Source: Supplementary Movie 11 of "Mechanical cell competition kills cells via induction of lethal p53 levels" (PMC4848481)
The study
The authors mix MDCK (dog kidney epithelial) cells of different genotypes and film the cultures for days. They ask how the populations affect each other, using cells in which the polarity gene scribble is silenced by tetracycline-inducible shRNA (scribKD).

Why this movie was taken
It tests whether p53 has a role. It is a co-culture of unlabelled wild-type (WT) cells and scribKD cells in which p53 was also knocked out by CRISPR (scribKD p53-/-). Grey is transmitted light, showing all cells. Green is GFP, a nuclear label carried only by the scribKD p53-/- cells; WT cells have no colour. Single panel, 10x air objective. Competition assays were usually plated at 1 scribKD to 10 WT. The printed clock runs from 0 to 114 hours; 39 frames suggest about 3 h per frame (inferred). No scale bar is visible in the frames supplied. Any white line is drawn by the authors.

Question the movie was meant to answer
What happens over time to scribKD cells lacking p53 when they are cultured with wild-type cells?

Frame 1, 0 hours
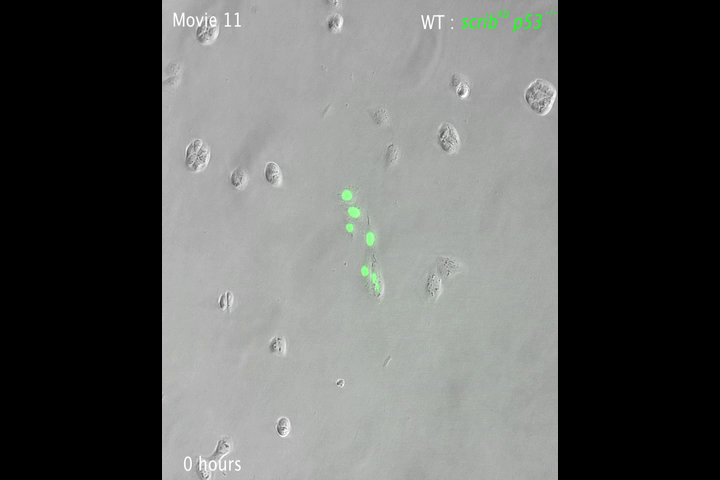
This culture pits two kinds of MDCK kidney epithelial cell against each other for space on one surface. Wild-type cells normally adhere through E-cadherin, divide, and merge their islands into a tight sheet whose cells become smaller as crowding rises. Scribble helps set apical-basal polarity and stabilise junctions. In other work, scribble-silenced MDCK cells survive on their own but die or are expelled when wild-type neighbours surround them. p53, which can halt division or trigger death under stress, is a candidate executor of that loss, so removing it asks whether the silenced cells still need it to lose.

The two populations have not yet met. The wild-type cells form scattered singles and small, compact, bright-edged islands, with most of the substrate bare. The scribKD p53-/- cells, marked by nuclear GFP, make up one loose chain of about seven nuclei; their bodies are so thin that little more than granules around the nuclei shows, suggesting they are spread very flat, as probably expected with weakened polarity and ample room. Nuclear size varies, and two nuclei at one end are small and narrow, which one frame cannot explain. With no contact or crowding, competition has probably not begun; growth must first close the gaps.

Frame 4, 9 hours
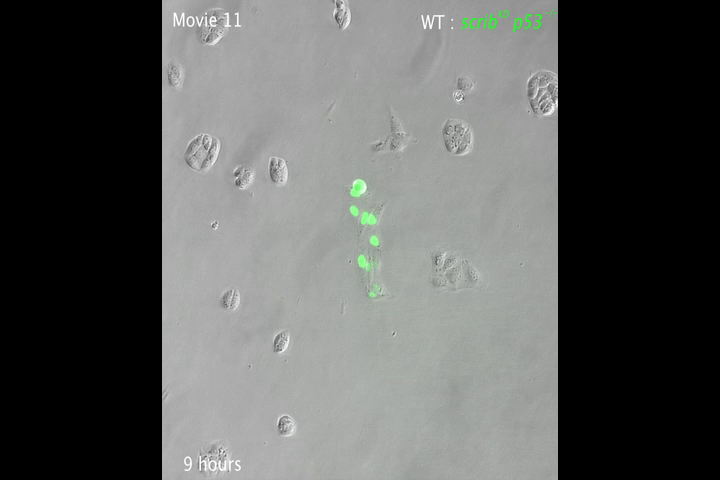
Both populations are still in a growth phase and have not met, so this interval reports how scribKD p53-/- cells behave on open substrate rather than how they compete. They are proliferating: by 3 hours the large second nucleus has given way to smaller ones, and by 9 hours a large mid-chain nucleus has done the same, each change fitting a division. The cell at the chain's end has now rounded up, with GFP throughout its body, as expected when the nuclear envelope breaks down in mitosis; rounding before death would look similar, so daughters must confirm it.

At the opposite end, the small nuclei are dim and irregular, perhaps lobed or fragmented, yet persist without detachment. With no wild-type contact, that is probably an intrinsic defect.

Wild-type islands gain cells while staying compact, showing strong cohesion, whereas a few unlabelled cells near the chain remain flat, elongated and motile, touching, parting and touching again.

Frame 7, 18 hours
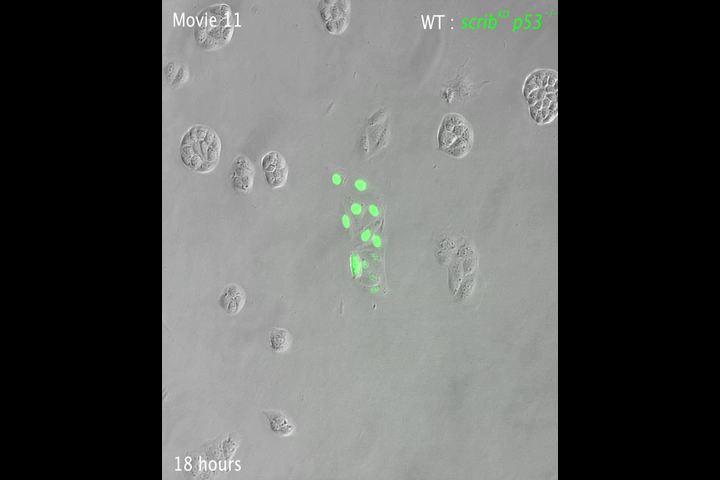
The scribKD p53-/- cells are still proliferating and spreading without wild-type contact. The rounded cell at the chain's end was in mitosis, since it has resolved into two flat daughters with compact nuclei; that takes the bright nuclei from seven to eight. The daughters have moved apart, one toward a wild-type island, and the chain has broadened into a thin patch two to three cells wide, so Scribble loss does not stop these cells from cycling or from staying together as a group.

Another cell, beside the dim nuclei, has just drawn into a thick, bright-edged spindle with GFP through much of its body. It may be entering mitosis squeezed between neighbours, or retracting under stress; its fate will tell.

At least four dim, mottled nuclei now sit in a flat, persistent part of the patch, so low reporter expression is as plausible as the nuclear defect I suggested earlier.

Wild-type islands add cells within smooth outlines, and the loose unlabelled cells nearest the patch have joined into a group, narrowing the gap.

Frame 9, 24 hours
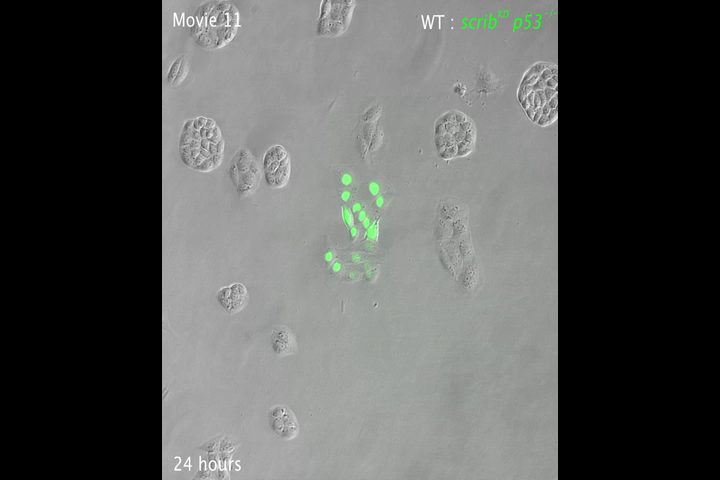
The scribKD p53-/- cells are dividing quickly while still essentially uncontested. The thick spindle was entering mitosis, as it resolved by 21 hours into two flat cells with small, paired nuclei, so retraction under stress is no longer the better reading. Another division among the upper cells fits the rise in bright GFP-positive cells from eight to ten, and by 24 hours there are about twelve. Two more have become thick, bright-edged spindles with GFP through their bodies; by that precedent they are probably entering mitosis, elongated perhaps because neighbours still hold them.

The dim, mottled nuclei persist in flat cells, which favours weak reporter expression over progressive death, though a nuclear defect remains possible.

Wild-type islands keep adding cells within smooth edges, and the nearest loose trio now almost touches the patch. Far from it, a small unlabelled cell that was round at the start persists as the blebbed cluster it had already become by 15 hours, probably dead or dying, but not through contact with scribKD cells.

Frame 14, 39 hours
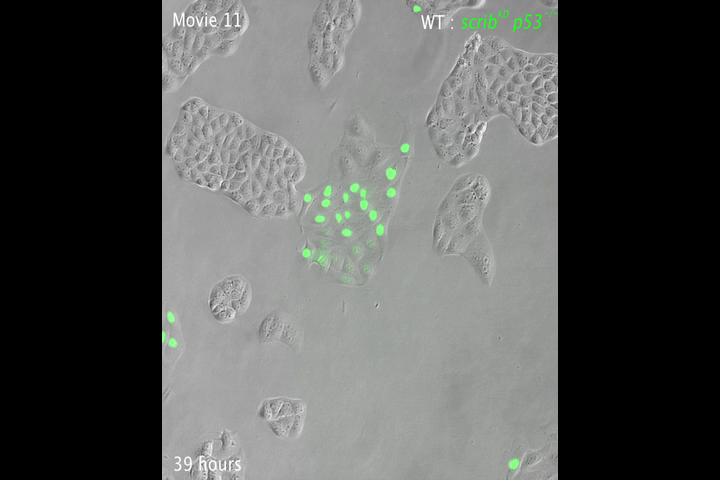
The scribKD p53-/- cells are still expanding, but their isolation has ended. Both earlier spindles divided, and another upper cell swelled with GFP at 27 hours and then resolved into small nuclei, so bright GFP-positive cells rise from about twelve to seventeen or eighteen. At 39 hours, parallel GFP bars in a lower-edge cell suggest chromosomes separating. The dim cells have increased to roughly eight, and one thickened briefly at 27 hours, so they are cycling too; weak reporter expression now fits better than a nuclear defect.

The patch spreads as a flat sheet with a long, smooth free edge, perhaps under actomyosin tension, while a leading cell stretches toward wild-type islands.

Wild-type islands meanwhile flatten, enlarge and fuse, probably sealing through E-cadherin junctions. The loose unlabelled group has joined the patch, and by 39 hours the large neighbouring wild-type sheet has just touched it. No GFP-positive cell visibly dies or compacts at these contacts, but the patch is not yet surrounded, so competition remains largely untested.

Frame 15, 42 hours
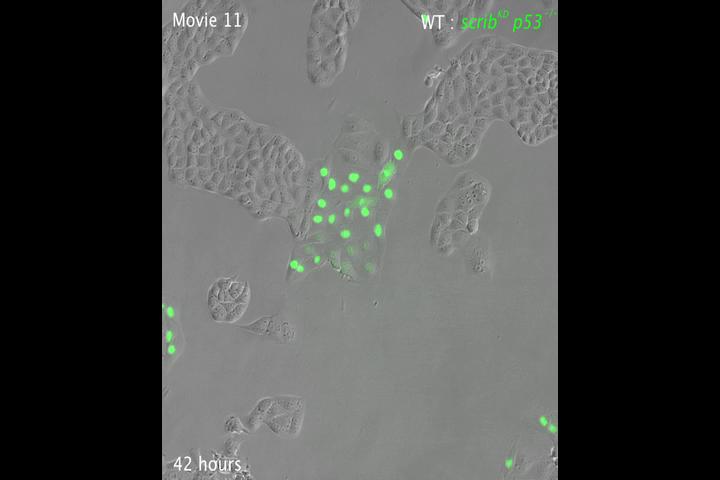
Wild-type sheets are now closing on the scribKD p53-/- patch from two sides. The neighbouring sheet has fused with another wild-type island, and its point of contact has widened into a border along the patch's flank. Wild-type cells there are elongated parallel to the border, and the nearest GFP-positive nuclei lie slightly further inward, as if the sheet is pushing, though their own migration could do the same. On the opposite side, another wild-type sheet has reached the patch's upper corner.

Contact has not stopped division. The parallel GFP bars were separating chromosomes, since that cell's place now holds an extra bright nucleus, taking the patch from about eighteen to nineteen. Two further cells have GFP through their bodies, by precedent probably entering mitosis.

Away from wild-type contact, dim cells at the free edge have drawn in and thickened with a ragged margin, probably retraction. Debris shed beside the opposite wild-type sheet suggests cell loss there, but no GFP-positive cell has clearly died.

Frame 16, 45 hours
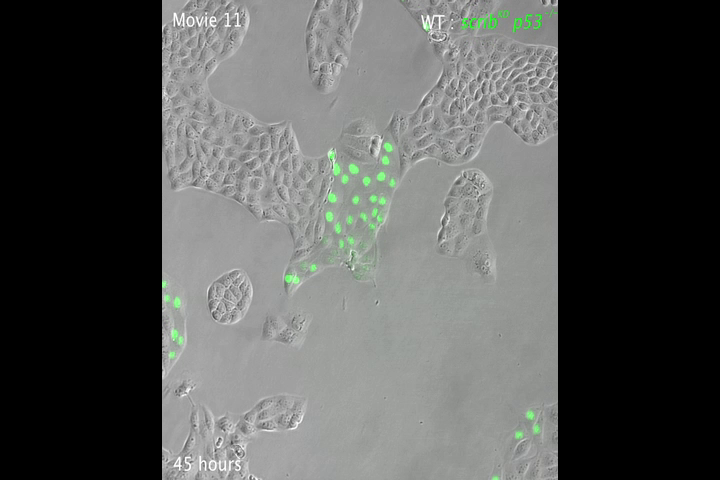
The scribKD p53-/- patch is now being displaced and compacted between two wild-type sheets while still multiplying. Along the longer flank the border and the nearest GFP-positive nuclei have moved inward together, and the opposite free edge has not advanced outward to match, so the cells pack closer. This favours pushing by the wild-type sheet over independent migration, although division also adds to the packing. The second sheet has meanwhile broadened its hold on the upper corner.

Both cells with GFP through their bodies have resolved into flat cells with compact nuclei, and bright nuclei rise from about nineteen to twenty-five, so proliferation continues under compression.

The long border is now bright and beaded, probably raised membrane or shed fragments. At its upper end one GFP-positive cell has become narrow, thick and bright-edged, the first such change at wild-type contact; mitosis, squeezing and early death all remain possible. At the free edge, dim cells have gathered into a bright fold, supporting retraction, while tip cells still stretch outward.

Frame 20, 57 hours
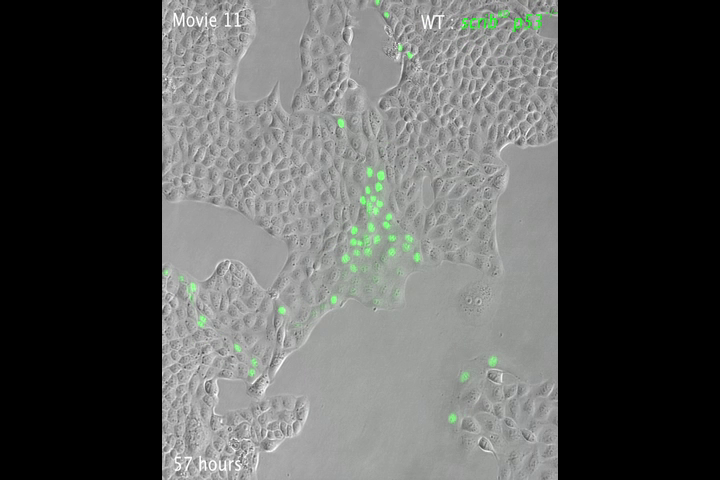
Wild-type sheets have closed around the scribKD p53-/- patch on three sides, squeezing its far end into a narrow column and leaving space only at the free edge. The opposite wild-type island had joined the encirclement by 57 hours. Wild-type cells lie elongated along the flanks, while the column's nuclei pack together and shift toward the free edge, as expected if the sheets push a less resistant tissue. One GFP-positive cell has been cut off and now sits alone among unlabelled cells, its nucleus intact.

Compaction has not caused mass loss: bright nuclei rise modestly from about twenty-five to twenty-nine, and small close pairs suggest continuing division. If p53 normally converts crowding into death, its absence could explain this survival, though no p53-competent cells are here for comparison.

At the patch's tail, one GFP-positive cell rounded and blebbed at 48 hours, then left debris and one fewer nucleus, so it probably died. The dim cells' retraction was transient; they have respread.

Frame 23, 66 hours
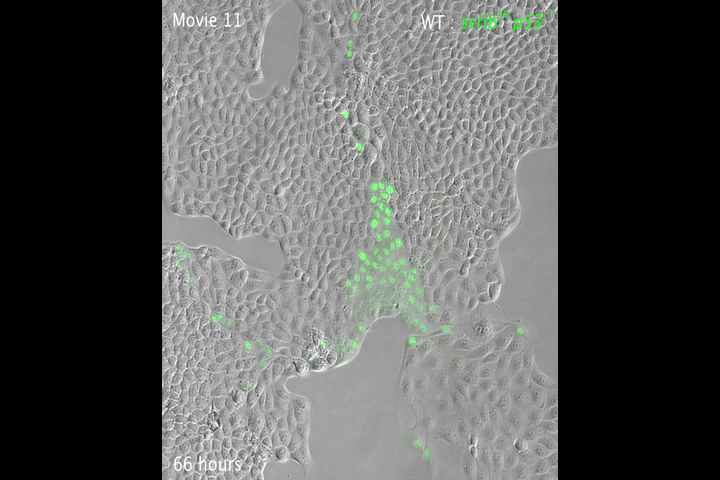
The scribKD p53-/- cells are out-dividing the squeeze: wild-type sheets have merged beyond the column's tip and pinched it to about two or three cells across, yet bright nuclei rise from about twenty-nine to roughly forty-five. Many of the new nuclei are smaller and lie toward the free edge, where paired GFP bars at 63 hours fit chromosomes separating, so division is probably fastest where there is most room. Some of the gain may be dim cells brightening.

The patch fans outward at its corner, where stretched cells now nearly bridge to the far island and narrow the remaining gap. The cut-off cell has probably divided too, as two wedge-shaped GFP-positive cells persist in the wild-type seam.

Losses look local. At the tail, a GFP-positive cell rounded at 60 hours and gave two compact nuclei by 63 hours; that spot is now a blebbed heap with GFP and unlabelled bodies, probably death or extrusion where sheets collide. p53 is therefore not needed for every loss, but the compressed column is surviving.

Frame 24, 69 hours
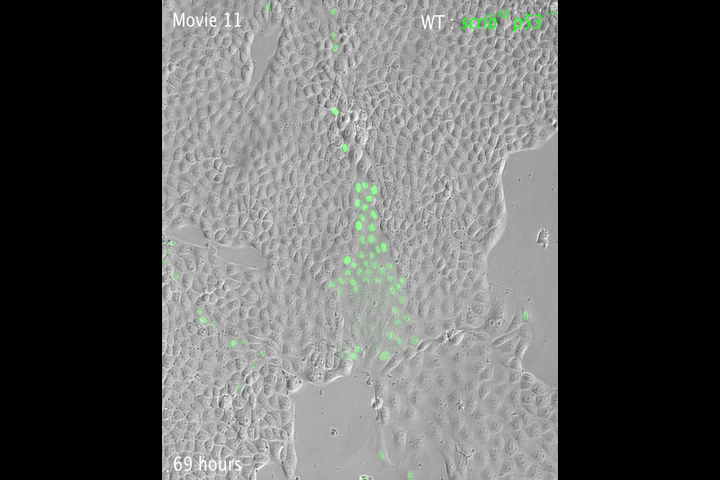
The scribKD p53-/- patch gains ground this interval by spreading rather than dividing. Its dim cells have flattened and advanced into the concave free edge, so the patch now meets the far island across most of the former opening, while the bright nuclei above hold almost the same arrangement and stay near forty-five. Crawling by edge cells, perhaps helped by contraction along the concave margin, probably closed the gap faster than division could.

The column is neither narrowing further nor losing nuclei, so flanking wild-type pressure may be balanced for now, or the patch's advance may have relieved it. The two cut-off cells also survive in the seam. Contact with the far island leaves less free space, making the coming hours a stricter test.

At the tail, the blebbed heap has become less prominent and loose bodies lie in the open gap, consistent with shedding of dead or extruded cells, although their origin is unclear. Wild-type sheets are meanwhile closing their own remaining holes.

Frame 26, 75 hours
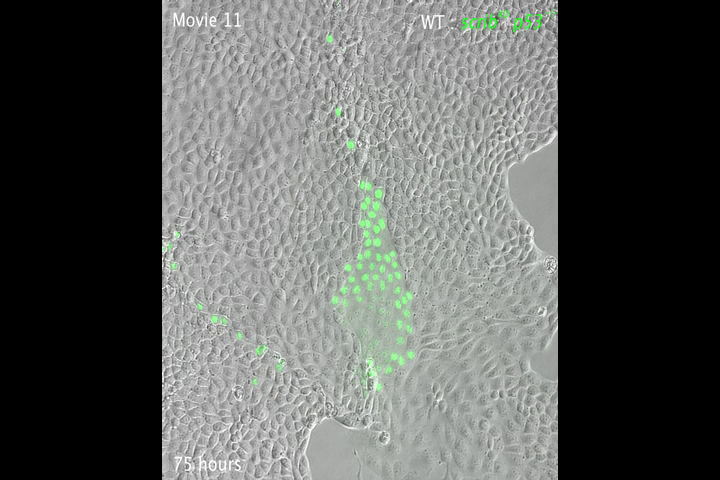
The scribKD p53-/- patch has lost its last free edge, and the wild-type tissue is now compacting its tail. By 72 hours the flanking sheet and far island had merged on the outer side; by 75 hours wild-type cells also close off the patch below its tail. The lower flank is indented, and GFP-positive cells at the tail have thickened into a bright, narrow clump with GFP in uneven patches. Collision squeezing is likely, with extrusion or death possible.

The main patch still holds roughly fifty bright nuclei, and the column is about as wide and populated as before. Being surrounded has therefore not caused rapid mass death, as expected if p53 links crowding to death. GFP brightens abruptly across the patch by 75 hours and the signal behind it rises too, which points to an imaging change rather than higher expression.

A separate group of GFP-positive cells shows the squeeze more plainly: caught as wild-type holes closed beside it, most now form a raised, single-file seam, yet compact nuclei persist, so compaction need not mean immediate elimination.

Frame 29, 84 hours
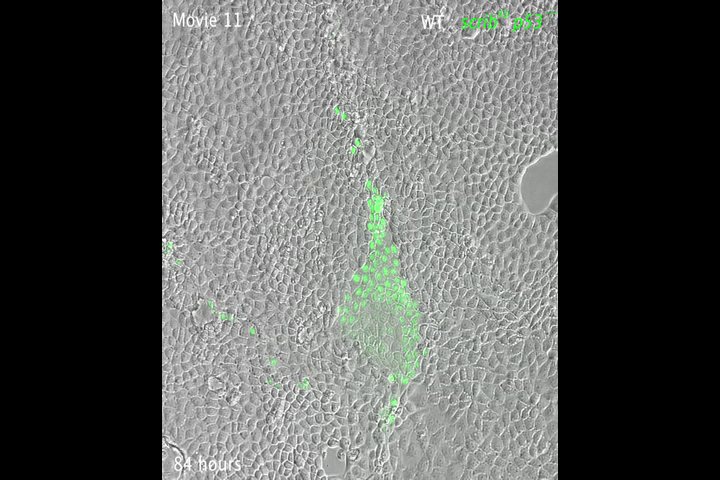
The scribKD p53-/- cells are enclosed, squeezed and still multiplying. Bright nuclei rise from roughly fifty to perhaps seventy (overlap makes the count approximate), mostly smaller and packed along the flanks. The column narrows further, and its upper nuclei crowd into a raised clump, so density is climbing without mass death. Outlines of small cells now show across the dim centre, suggesting tighter, taller packing, though a focus change could contribute.

The clearest test is the seam beyond the column, where two isolated GFP-positive cells each become a close pair, first one, then the other. Wild-type contact therefore does not stop division without p53. Survival is not universal: the uppermost isolated GFP nucleus, intact at 78 hours, is replaced by scattered GFP specks at 81 hours, as expected if that cell died and broke up.

The tail clump has been drawn out, with only a thin neck between it and the patch, and its bright, thickened cells persist rather than being promptly eliminated. The separate single-file group breaks into dispersed cells.

Wild-type cells have become smaller as they nearly close the lower hole. Rough unlabelled clusters within their sheet suggest crowding also costs wild-type cells.

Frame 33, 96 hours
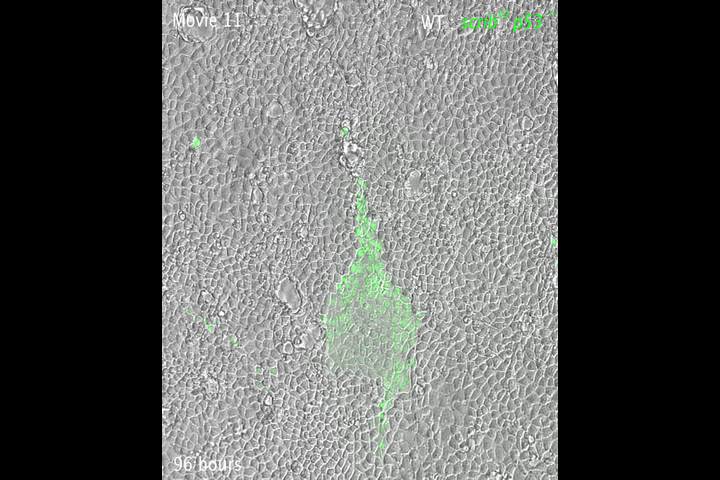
Wild-type tissue still pinches the scribKD p53-/- group at both ends, but the main patch now holds its ground and even pushes back. Although fully surrounded, its body widened by roughly a fifth by 93 hours, then held steady. Its dim centre now shows a close mosaic of small, sharply outlined cells, supporting tighter packing. Detectable nuclei, weak ones included, rise by roughly a fifth with no wave of loss, though fainter signal and overlap make that approximate. Growth pressure inside probably drives this bulging; material squeezed out of the ends could contribute.

The column's raised clump has resolved into a file one or two cells wide, and the tail is a thin strand continuous with the patch.

The isolated seam cells fare worse: four GFP signals fall to about one, probably through death or extrusion without p53. A smooth blister swells within the seam at 93 hours and by 96 has shrunk to a rough ring with blebbed bodies around it, so the ring itself is probably a deflated blister and not proof of how the cells were lost.

Wild-type cells have closed their holes and become smaller; smooth, changing blisters elsewhere may be the fluid-filled domes that highly confluent epithelial cultures often form (PMC10690596).

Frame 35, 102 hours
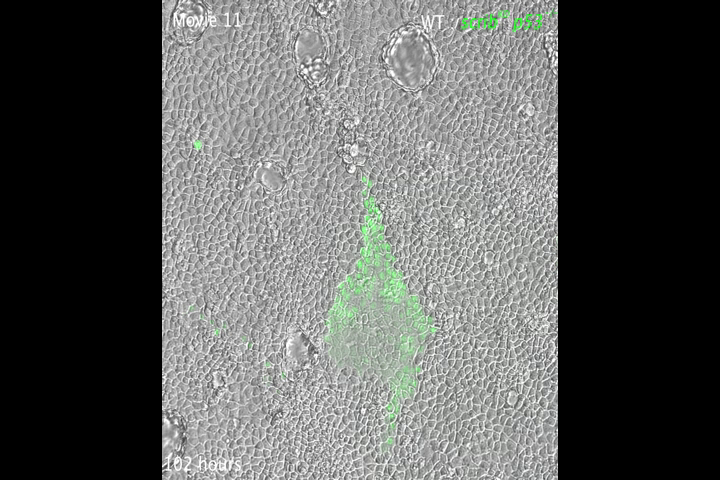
The scribKD p53-/- patch keeps its place within an increasingly crowded wild-type sheet and still widens slightly across its middle. Its nuclei now pack tightly along the shoulders, the column is well populated and mostly two or three cells wide, and the dim centre shows a sharper mosaic of small cells. Some division probably continues, but without a clear mitosis, rearrangement could explain the extra crowding. Near-complete confluence has still brought no wave of death.

Isolation remains riskier. The seam's last GFP signal faded by 99 hours and is now gone, leaving rounded, blebbed bodies, which strengthens the case for death or extrusion without p53. Yet the dispersed single-file descendants persist, so being cut off is not always fatal.

Wild-type cells also become smaller, and one blister inflates into a large, smooth dome while its neighbour partly folds. This supports fluid pumped beneath a sealed, polarised epithelium; as a rise and fall of fluid, it should not be read as cell loss.

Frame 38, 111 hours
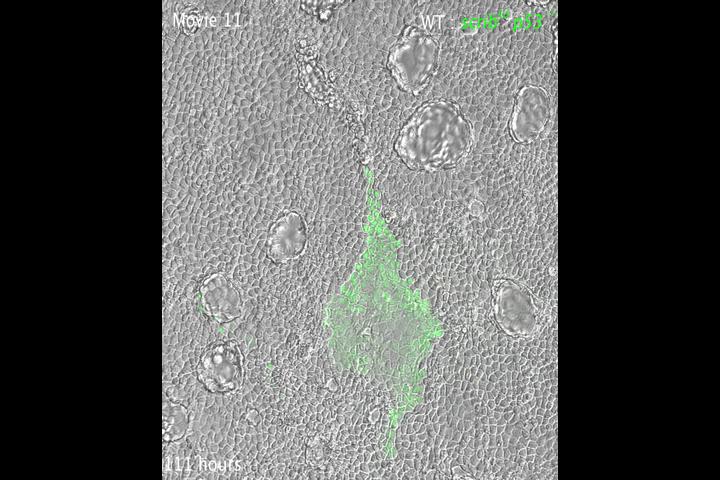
The scribKD p53-/- patch is holding its territory and edging outward despite complete enclosure. Its middle widens a little, and both the column tip and the tail reach slightly further. Nuclear GFP is visible through more of the formerly dim centre, perhaps from denser packing or stronger expression, and with no clear mitosis division can only be inferred. A small bright-edged bump in the centre appears at 108 hours and shrinks by 111, probably one extrusion or a tiny blister, not spreading loss.

The blebbed seam beyond the column narrows without regaining GFP, as if being cleared or squeezed shut. A lone bright GFP spot far from the patch vanishes by 105 hours, whereas several dispersed cells persist, some along a new dome's rim.

Large domes arise repeatedly in wild-type tissue; one beside the seam grows from 105 hours, while another over its far end inflates, then collapses. No large dome forms in the patch. Scribble loss might weaken the sealing needed to trap fluid, but in the same study's co-culture of competition-resistant scribble cells a dome at the clone's edge carries GFP, so this is only a guess.

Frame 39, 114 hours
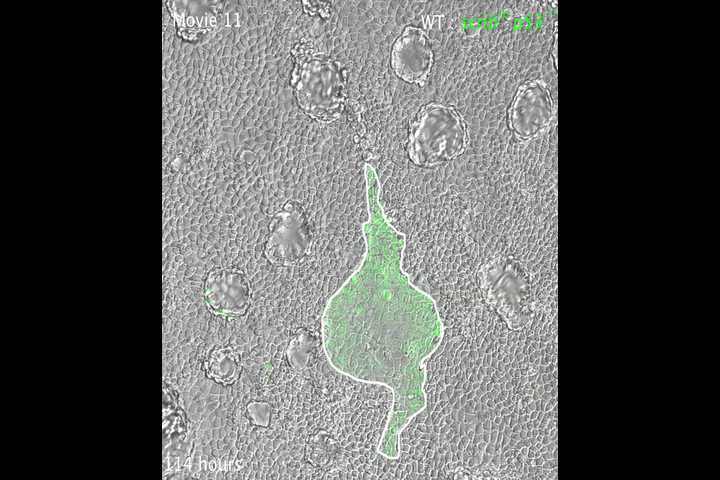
The scribKD p53-/- cells end the movie as an intact, enclosed colony that is neither being eliminated nor visibly gaining ground. Its width, column and tail barely change, and small polygonal cells with GFP-positive nuclei fill most of it. The authors' outline includes the weakly labelled centre, supporting the view that those cells belong to the patch. The central bump shrinks to a speck without spreading loss.

Outside it, most dispersed GFP-positive cells also persist, some on a dome's rim, while the seam beyond the column stays blebbed and without GFP. Wild-type domes remain dynamic: one inflates at the seam's far end, another appears against the patch's flank, and the largest shrinks, as expected from fluid pumped under a sealed sheet.

Overall, cells lacking p53 were squeezed and displaced yet multiplied and mostly survived, with local losses. If p53-competent scribKD cells die under the same crowding, as other work indicates, p53 is probably required for most of that elimination; this movie lacks that control.

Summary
Wild-type MDCK cells grow as cohesive islands that fuse into a tight, crowding sheet, while scribKD p53-/- cells spread flat and compete with them for space. From 0 to 39 hours the GFP-marked cells proliferated freely, bright nuclei rising from about seven to seventeen or eighteen, until wild-type islands touched them. Between 42 and 66 hours the wild-type sheets converged, displaced the patch and squeezed its upper part into a column, yet bright nuclei reached about forty-five. By 75 hours the patch had no free edge. Enclosed, it still rose to perhaps seventy bright nuclei by 84 hours, then widened through 93 hours and slightly further by 111, with detectable nuclei still increasing, probably driven by internal growth. Losses were local: single cells or small clumps disappeared at the tail and in the seam beyond the column. From about 90 hours the wild-type sheet, growing denser, raised domes. At 114 hours the patch remained intact, full of small, packed cells.

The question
In this culture, scribKD cells lacking p53 were compacted by wild-type cells but mostly survived, kept dividing after contact and persisted as a surrounded colony. The movie answers that descriptive question clearly: 39 to 66 hours shows contact and squeezing with rising numbers, 75 to 84 hours enclosure without mass death, and 114 hours the surviving colony. Survival was not complete, since isolated cells vanished between 78 and 102 hours. The movie itself contains no p53-competent scribKD cells, but the same study's Supplementary Movie 1 does: there, scribKD clones compacted by wild-type cells fell from nearly ninety detectable GFP nuclei at 28 hours to about twenty at 52, while scribKD cells grown together did not decline. That contrast supports a need for p53 in most of the elimination, although the movies are separate fields with different starting groups. This movie mainly follows one patch, and late counts are uncertain as nuclei overlap and GFP fades.

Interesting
First, seam cells divided between 75 and 84 hours but had lost GFP by 102, leaving blebbed bodies, while the large patch survived. Small groups may face p53-independent death or extrusion. I am moderately confident of the loss, less of its cause, since a blister swelled and collapsed in the seam meanwhile and some dispersed cells elsewhere persisted. Varying initial group size, with caspase reporters and confocal imaging, would test this.

Second, large domes arose repeatedly in wild-type tissue but not within the patch, where only a small, brief bump appeared. Scribble loss may impair sealing or fluid transport, but a dome at the edge of the competition-resistant scribble clone in Supplementary Movie 10 carried GFP, and one patch could miss domes by chance. Pure cultures, resistance measurements and Scribble rescue would test it.

Third, weakly labelled cells persisted from early on and formed much of the patch's centre, and flat unlabelled cells joined it by 39 hours. Reporter silencing is likely for the weak cells, but the unlabelled cells' genotype is uncertain; they were later squeezed into the seam beyond the column, so some blebbed bodies there may be theirs. Staining for Scribble, p53 and GFP would show whether all are truly scribKD p53-/-.

